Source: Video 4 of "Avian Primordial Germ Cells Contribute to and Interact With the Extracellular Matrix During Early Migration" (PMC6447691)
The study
The authors examine which matrix genes quail primordial germ cells (PGCs, the founder cells of the germline) express, and film PGCs together with labelled matrix in living transgenic quail embryos.

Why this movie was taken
It is part of the live imaging of PGCs and matrix in unperturbed embryos. It shows the lateral germinal crescent, an extra-embryonic region, of one stage HH4 embryo, filmed from the dorsal side. All cells carry the transgene: nuclei are blue (H2B-Cerulean) and cell bodies green (Dendra2). PGCs are larger and brighter than surrounding cells. Red is fibronectin, labelled by an injected AlexaFluor 594 antibody. Single panel; anterior is up, embryonic tissue lower right, extra-embryonic tissue left and upper left; the midline is out of view to the right. Each frame is a confocal projection of 3 optical slices (2.3 µm each), 20x. Scale bar 50 µm. The caption gives 1.5 min intervals and 43 min in total, but the file has only 18 frames, so the frame interval is uncertain.

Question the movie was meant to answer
How do PGCs and fibronectin move, and where are PGCs relative to fibronectin over time?

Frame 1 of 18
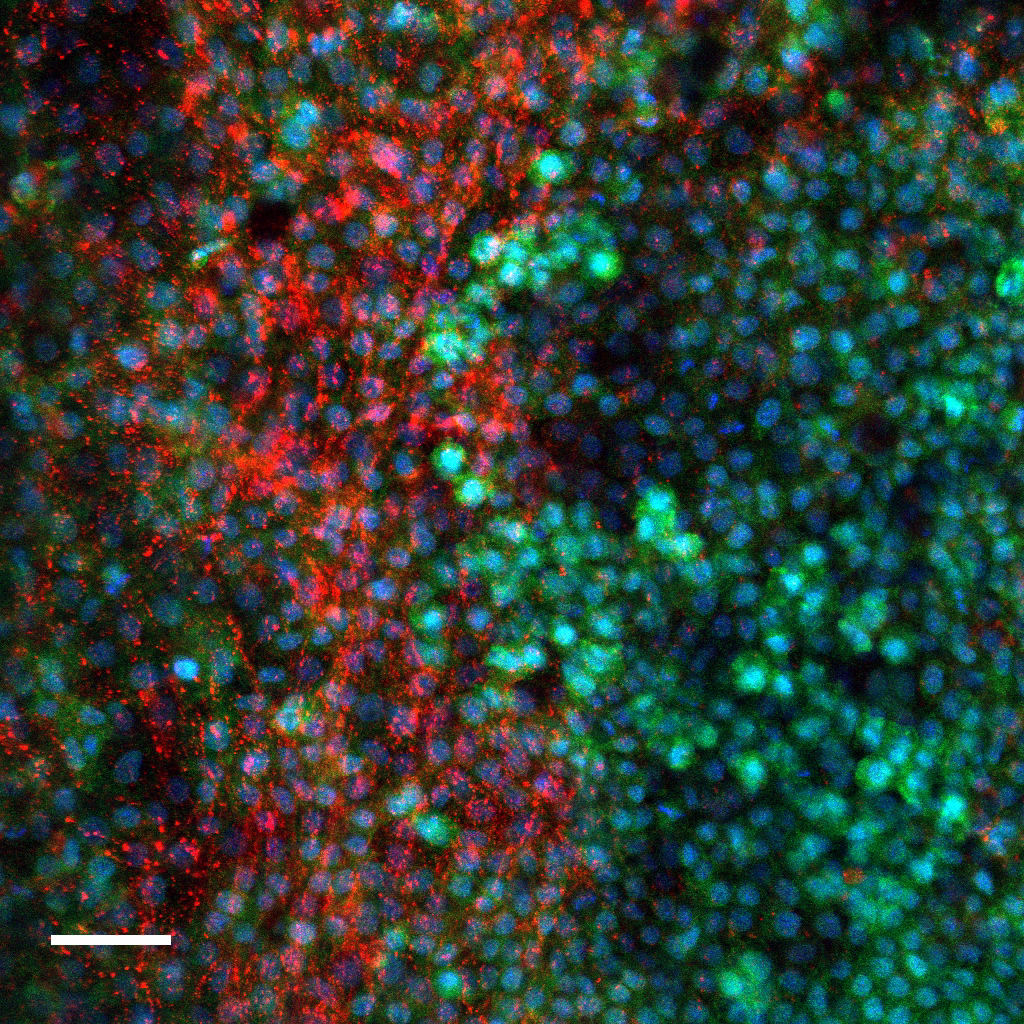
At HH4 the quail embryo is gastrulating, and its germline is still a scattered set of migrants outside the future body. In avian embryos, primordial germ cells (PGCs) arise in the central epiblast, move to the lower layer and reach the germinal crescent, largely carried by displacement of the hypoblast; later they enter blood vessels and travel to the gonads. Fibronectin is assembled by cells into fibrils, notably at the epiblast's basal surface, and can serve as a substrate for adhesion and migration. Because matrix in early avian embryos moves with the tissue, filming both together can show whether PGCs crawl relative to fibronectin or are carried along with it.

At the start, fibronectin forms a dense but patchy band of puncta and short fibrils among extra-embryonic cells, and thins sharply toward the embryo. This thin projection may pass through different layers on the two sides, so the drop need not mean the matrix is absent there. Large, rounded cells with strong H2B-Cerulean and Dendra2, probably PGCs, sit at this border: a loose cluster along its inner edge, and a pair just posterior, beside a fibronectin-rich patch. Other bright cells lie in the fibronectin-poor embryonic side. One frame cannot show who is moving.

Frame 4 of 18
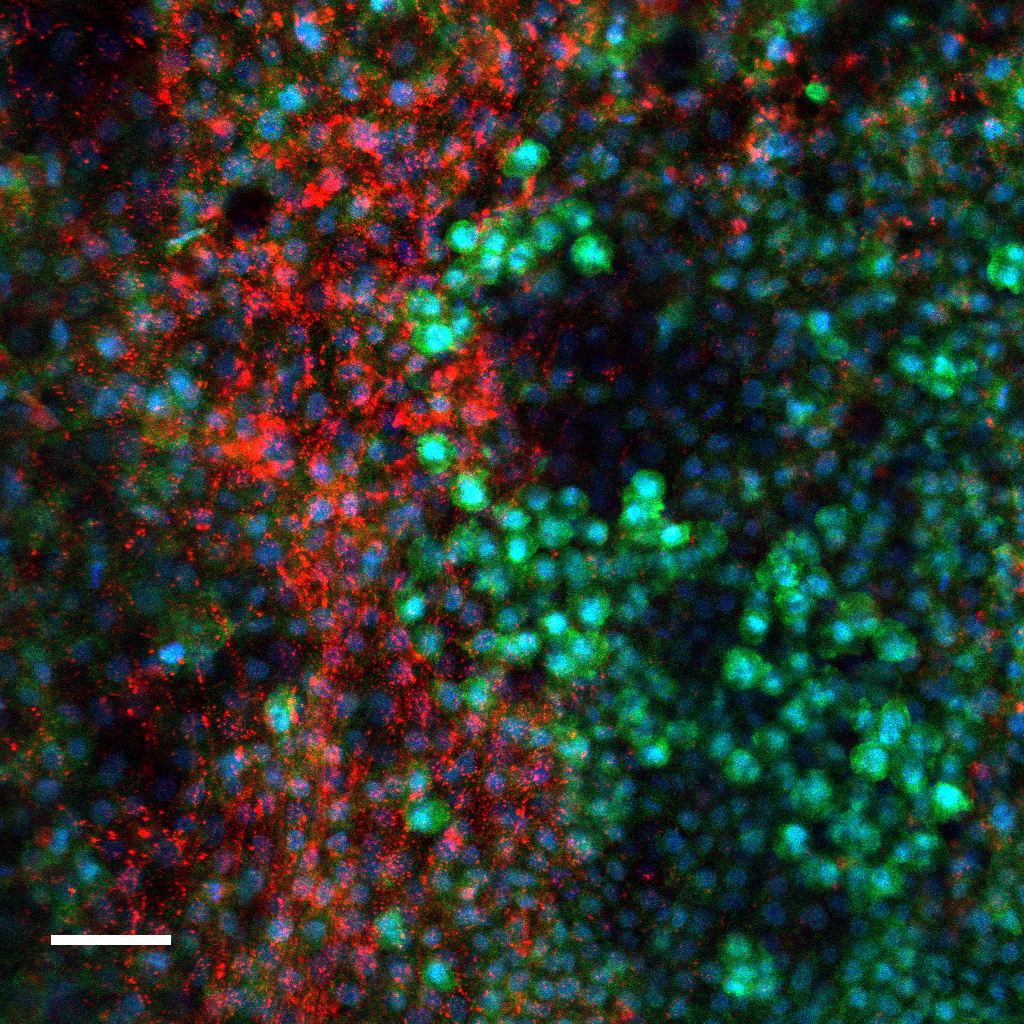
The germinal crescent tissue is shifting forward and outward as a sheet, and most PGCs travel with it. Fibronectin patches, neighbouring nuclei and the anterior PGC cluster move in similar directions, by up to about 10 µm, so they largely keep their relative positions. This fits passive carriage with tissue and matrix, though whole-embryo drift would look the same; less displacement posteriorly hints that the tissue also deforms.

One PGC breaks the pattern. In the pair beside the fibronectin-rich patch, the upper cell follows the tissue, while late in the interval the lower one moves several micrometres back and toward the embryo, widening the gap between them. That is local movement against the general flow, perhaps active migration, or pushing by neighbours.

The bright cells on the embryonic side now look rounder and more numerous, but small surrounding nuclei dim there too, so the optical slices have probably shifted into the PGCs' layer. The PGCs need not have increased in number.

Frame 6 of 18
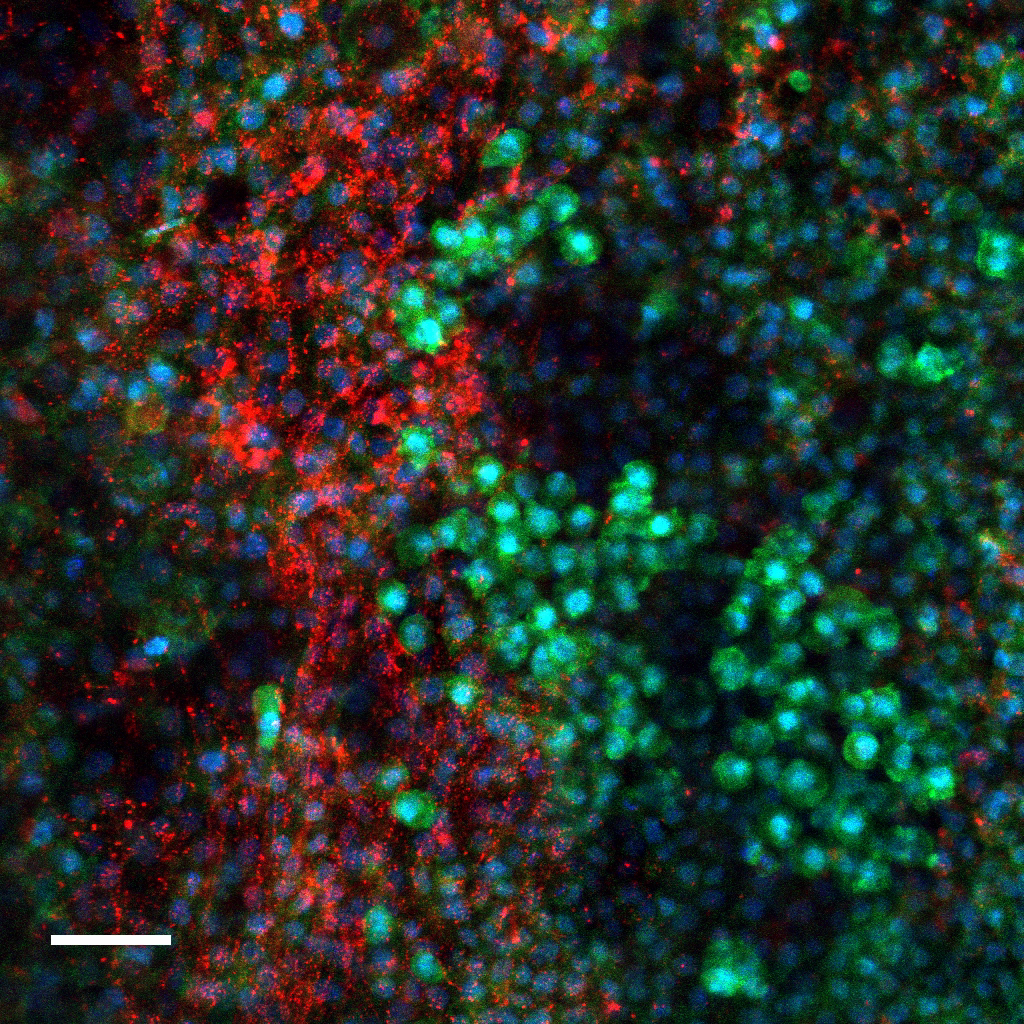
The outermost posterior PGC, so far a compact oval inside the fibronectin band, stretches along the band and becomes a second cell that does not simply ride with it. It lengthens from about 19 to 29 µm, with Dendra2-filled extensions ahead of and behind its nucleus and a fibronectin strand along its embryonic side. Nearby matrix advances about 4 µm while its nucleus does not, so the cell slips about 5 µm backward. A stretched, slipping cell beside a matrix strand suggests crawling, although squeezing by neighbours could also elongate it.

The lower PGC of the pair also keeps leaving its partner and the fibronectin-rich patch. It shifts about 10 µm toward the embryo and forward, while its partner, the patch and the anterior cluster continue outward and forward by about 5-9 µm. It has moved roughly 15 µm relative to nearby matrix, ending about 33 µm from its partner beside the loose bright-cell group. That group drifts outward, so neither whole-embryo drift nor carriage with these neighbours explains the path; crawling, pushing, or a different flow in the PGC's own layer could.

The other border PGCs largely keep their places among the fibronectin patches, and the most anterior one moves with the short strand beside it. Carriage still dominates.

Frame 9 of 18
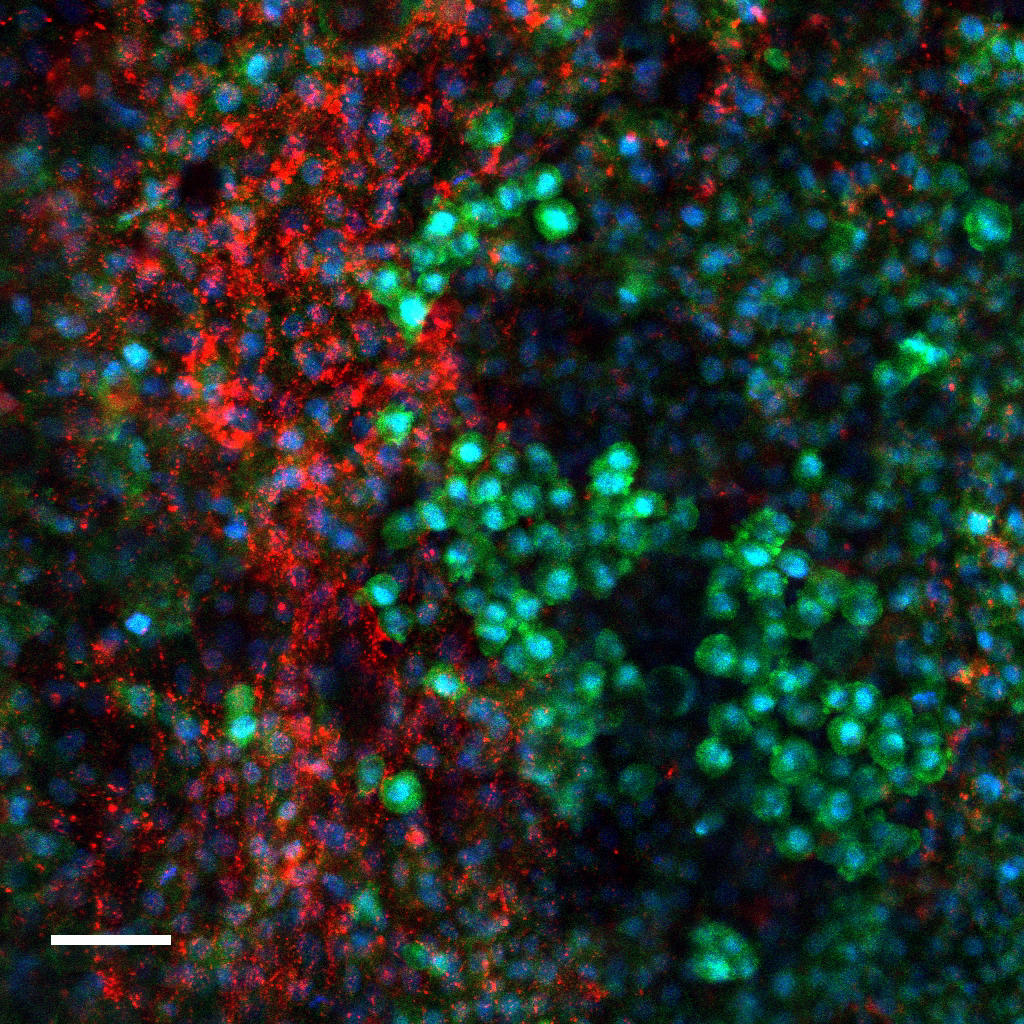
The PGC that had broken away now stops moving on its own and rides with the tissue. It and its former partner both travel about 11-12 µm outward and forward, and the gap between them stays at about 32 µm. Its independent movement was therefore a brief episode, whether it crawled, was pushed or was carried by a different local flow.

Most other border PGCs and neighbouring fibronectin patches shift together by roughly 8-15 µm. The last step is the largest, but the whole field takes it together, so it says little about the tissue. The outermost posterior PGC is the exception: it moves about 11 µm outward but not forward, while adjacent matrix advances about 6 µm, so it slips further back along the fibronectin band. Its nucleus now lies at its posterior end, with a Dendra2-filled lobe left anteriorly, as in a cell moving posteriorly, though a slower layer could also hold it back.

A rounded, nucleus-free space, nearly 30 µm across, becomes clear inside the band just in front of this PGC, with fibronectin along its rim. It may be a cavity or a large yolky cell that the slices have reached.

At the fibronectin-rich patch, one bright PGC turns from rounded to angular, with a tip pointing posteriorly along the matrix. This may be a protrusion or stretched adhesion, but the cell gains no clear ground relative to the patch.

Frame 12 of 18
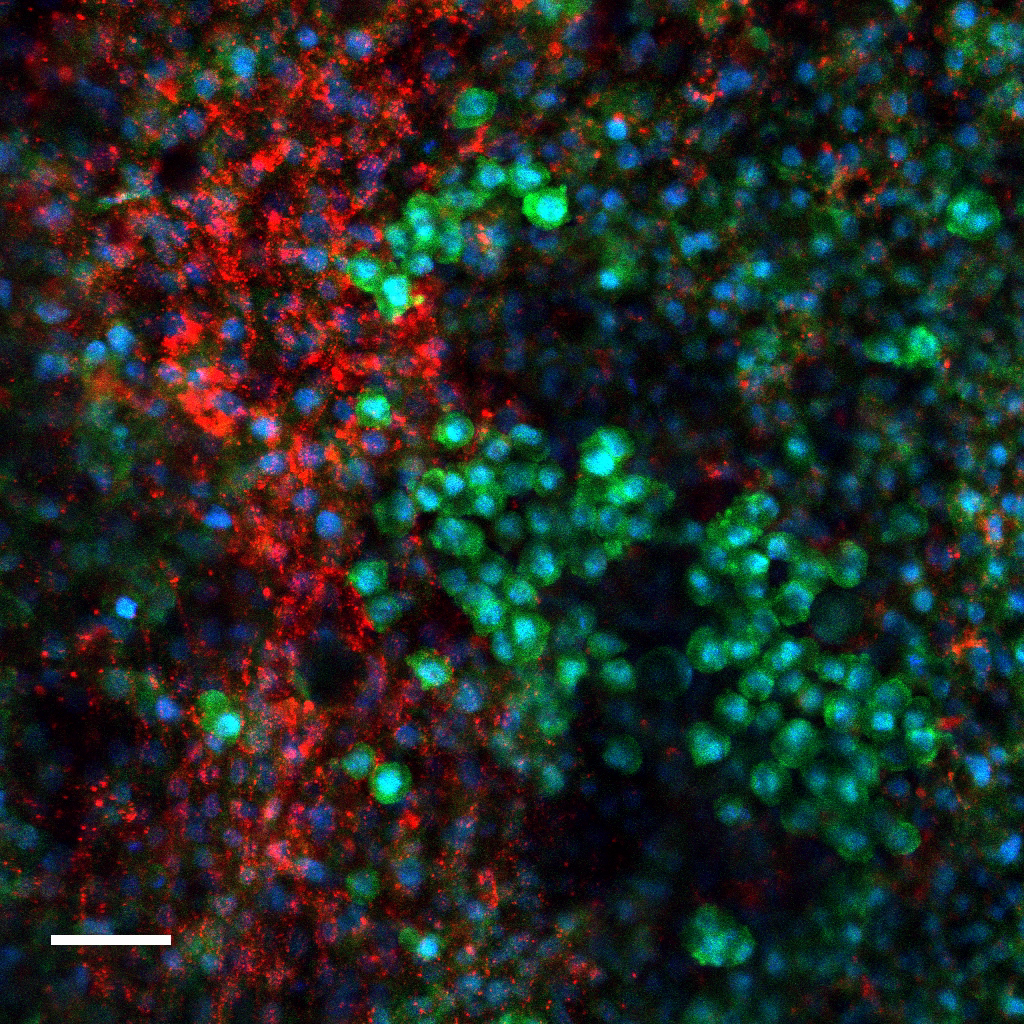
Most border PGCs are still carried along with their fibronectin surroundings. The PGC that left its pair and its former partner each move about 11-12 µm outward and forward, keeping a gap of 32-35 µm, so the earlier local movement has not resumed. The nearby fibronectin-rich patch and the surrounding nuclei shift similarly, most in the last two steps, when nearly everything jumps together; some whole-embryo drift may be included. The embryonic side moves less far outward than the crescent, consistent with continuing tissue deformation.

The outermost posterior PGC keeps slipping: it advances only about 2 µm while the adjacent matrix advances about 6 µm. It is now shorter, with its nucleus still at the posterior end and its lobe still anterior. The round space in front of it moves forward with the band, fibronectin still around its rim.

The angular PGC at the patch gives no support for crawling: its posterior tip becomes blunter and it keeps its place on the matrix. Fibronectin puncta overlap its edge, suggesting contact, although a three-slice projection cannot prove adhesion. The bright PGC at the inner end of the anterior cluster now shows small bumps, possibly blebs. In zebrafish, PGCs migrate by blebbing (PMC8260996), but one frame cannot show whether this drives movement here.

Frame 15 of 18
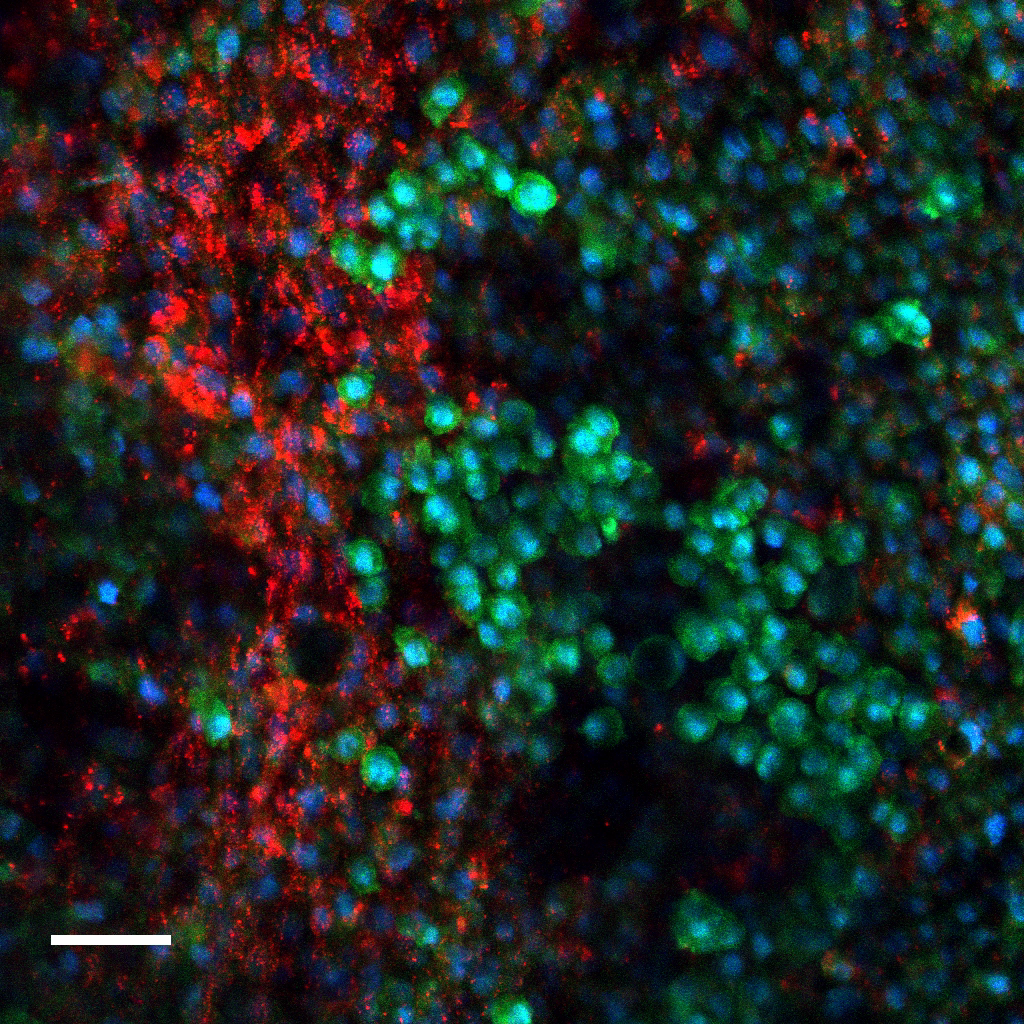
The germinal crescent goes on moving outward and forward with its PGCs and fibronectin. All regions of the field slow together mid-interval and then jump together, in a rhythm that recurs through the movie along with a change in brightness, so the pause more likely comes from the imaging or whole-embryo shifts than from the tissue. The former pair moves about 11 and 9 µm, the fibronectin-rich patch about 9 µm, and the pair's gap widens only slightly, to about 37 µm, so this PGC shows no renewed breakaway.

The bright PGC at the inner end of the anterior cluster bears small bumps that change position between frames and then disappear, leaving a smooth, round cell. This strengthens the case for blebbing, but not for bleb-driven migration: it trails the adjacent fibronectin by roughly 5 µm yet moves much like nuclei on its embryonic side. Its close neighbour shifts around it, so the cluster is rearranging locally.

The outermost posterior PGC moves about 3-4 µm outward and hardly forward, while the matrix beside it advances about 7 µm. The same backward slip has now continued for several intervals, so a passing jostle is unlikely; sustained crawling or a slower layer at its depth remains possible. The angular PGC keeps its posterior tip and its contact with the matrix.

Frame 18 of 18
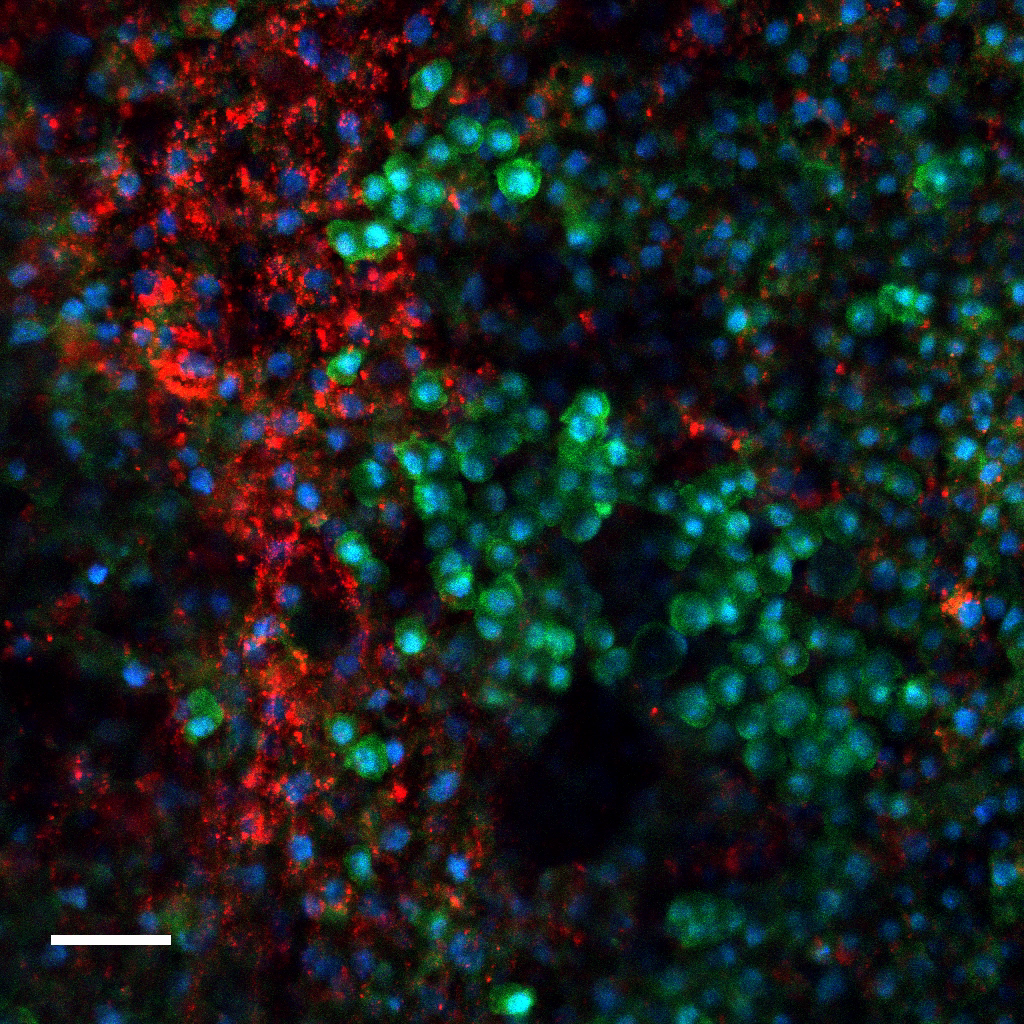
The crescent ends the movie still carrying most PGCs and fibronectin outward and forward. The former pair moves about 11 µm, much like nearby nuclei and matrix, and its gap stays at 36-38 µm. The bright PGC of the anterior cluster now keeps pace with its fibronectin surroundings, so its earlier lag did not continue. It roughens with small bumps and then smooths again, which supports repeated blebbing without net migration. Movement is mainly forward on the embryonic side but also outward in the crescent, so the tissue is probably stretching as it flows.

At the fibronectin patch, the angular PGC withdraws its posterior tip and moves about 13 µm forward, while its neighbour moves only about 4 µm, so the two swing around each other. Released adhesion, crawling or jostling could each explain this.

The outermost posterior PGC again moves outward, about 8-9 µm, with no forward component, while the adjacent matrix advances about 6 µm. It therefore ends much farther back along the fibronectin band than it began: about 37 µm of slip over the whole movie, against about 6 µm for another PGC nearby.

Overall, PGCs mostly travel with fibronectin, but one left its partner briefly and one slid along the band throughout; these frames cannot prove adhesion or active crawling.

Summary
At HH4, quail PGCs lie among extra-embryonic tissues whose movement can transport them, while cells assemble fibronectin that also moves with the tissue. The 18 frames span 43 min at about 2.5 min each, or about 26 min if the stated 1.5 min interval is right. The germinal crescent moved outward and forward throughout, and border PGCs and the fibronectin-rich patch travelled roughly 55-60 µm together. Much of this was shared by the whole field, embryonic side included, so embryo drift may contribute. The remainder was uneven: the crescent moved about 15 µm farther outward than the embryonic side, and posterior tissue advanced less than anterior, so the tissue or its layers probably stretched.

Two PGCs moved differently. One left its partner between about frames 3 and 6, widening their separation from about 16 to 33 µm, then rode with the tissue. The outermost posterior PGC elongated to about 29 µm beside a fibronectin strand by frame 6 and slipped backward along the band in every interval. Probable blebs came and went on an anterior PGC after about frame 12 without net migration. By frame 18, the angular PGC had withdrawn its tip and swung around its neighbour.

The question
The movie answers this partly. PGCs and fibronectin mostly move together: frames 1, 6, 9, 15 and 18 show the anterior cluster staying beside the same matrix patch. PGCs sit mainly along the inner edge of the fibronectin band, with a few inside it, while most bright cells occupy the fibronectin-poor embryonic side. Their positions are not fixed: one PGC leaves the patch by frame 6, and the outermost posterior PGC ends about 37 µm farther back relative to adjacent fibronectin than it began, against about 6 µm for another PGC nearby. The frames cannot separate crawling from pushing or layer-specific flow, nor prove contact in depth.

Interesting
1. The outermost posterior PGC is the best candidate for active migration: it stretches along the band in frames 4-6, carries its nucleus at its posterior end by frame 9, and slips against both fibronectin and neighbouring nuclei throughout. Confidence in the slip is high, in crawling moderate. Full-depth stacks with an actin reporter, before and after blocking contractility, would test it.

2. Fibronectin looks coarser by frame 18, but this is probably optical. Nuclei coarsen by a similar 16-17%, the field dims by nearly half, and an apparently earlier recording of this embryo (Video 3) coarsens likewise before this movie starts fine again. A cell-poor gap, about 60-70 µm across, also darkens behind the central bright-cell group by frames 15-18, where frame 1 shows nuclei; tissue curving out of the slices is likely, though parting under stretch is possible. Full-depth stacks would distinguish these.

3. The embryonic-side bright cells are numerous and vary in size, including large pale cells with faint nuclei (frames 9-18). Some may be yolky hypoblast cells rather than PGCs, so brightness alone could overcount the germline. Confidence is moderate. Staining the same embryo for DAZL or VASA after filming would identify them.

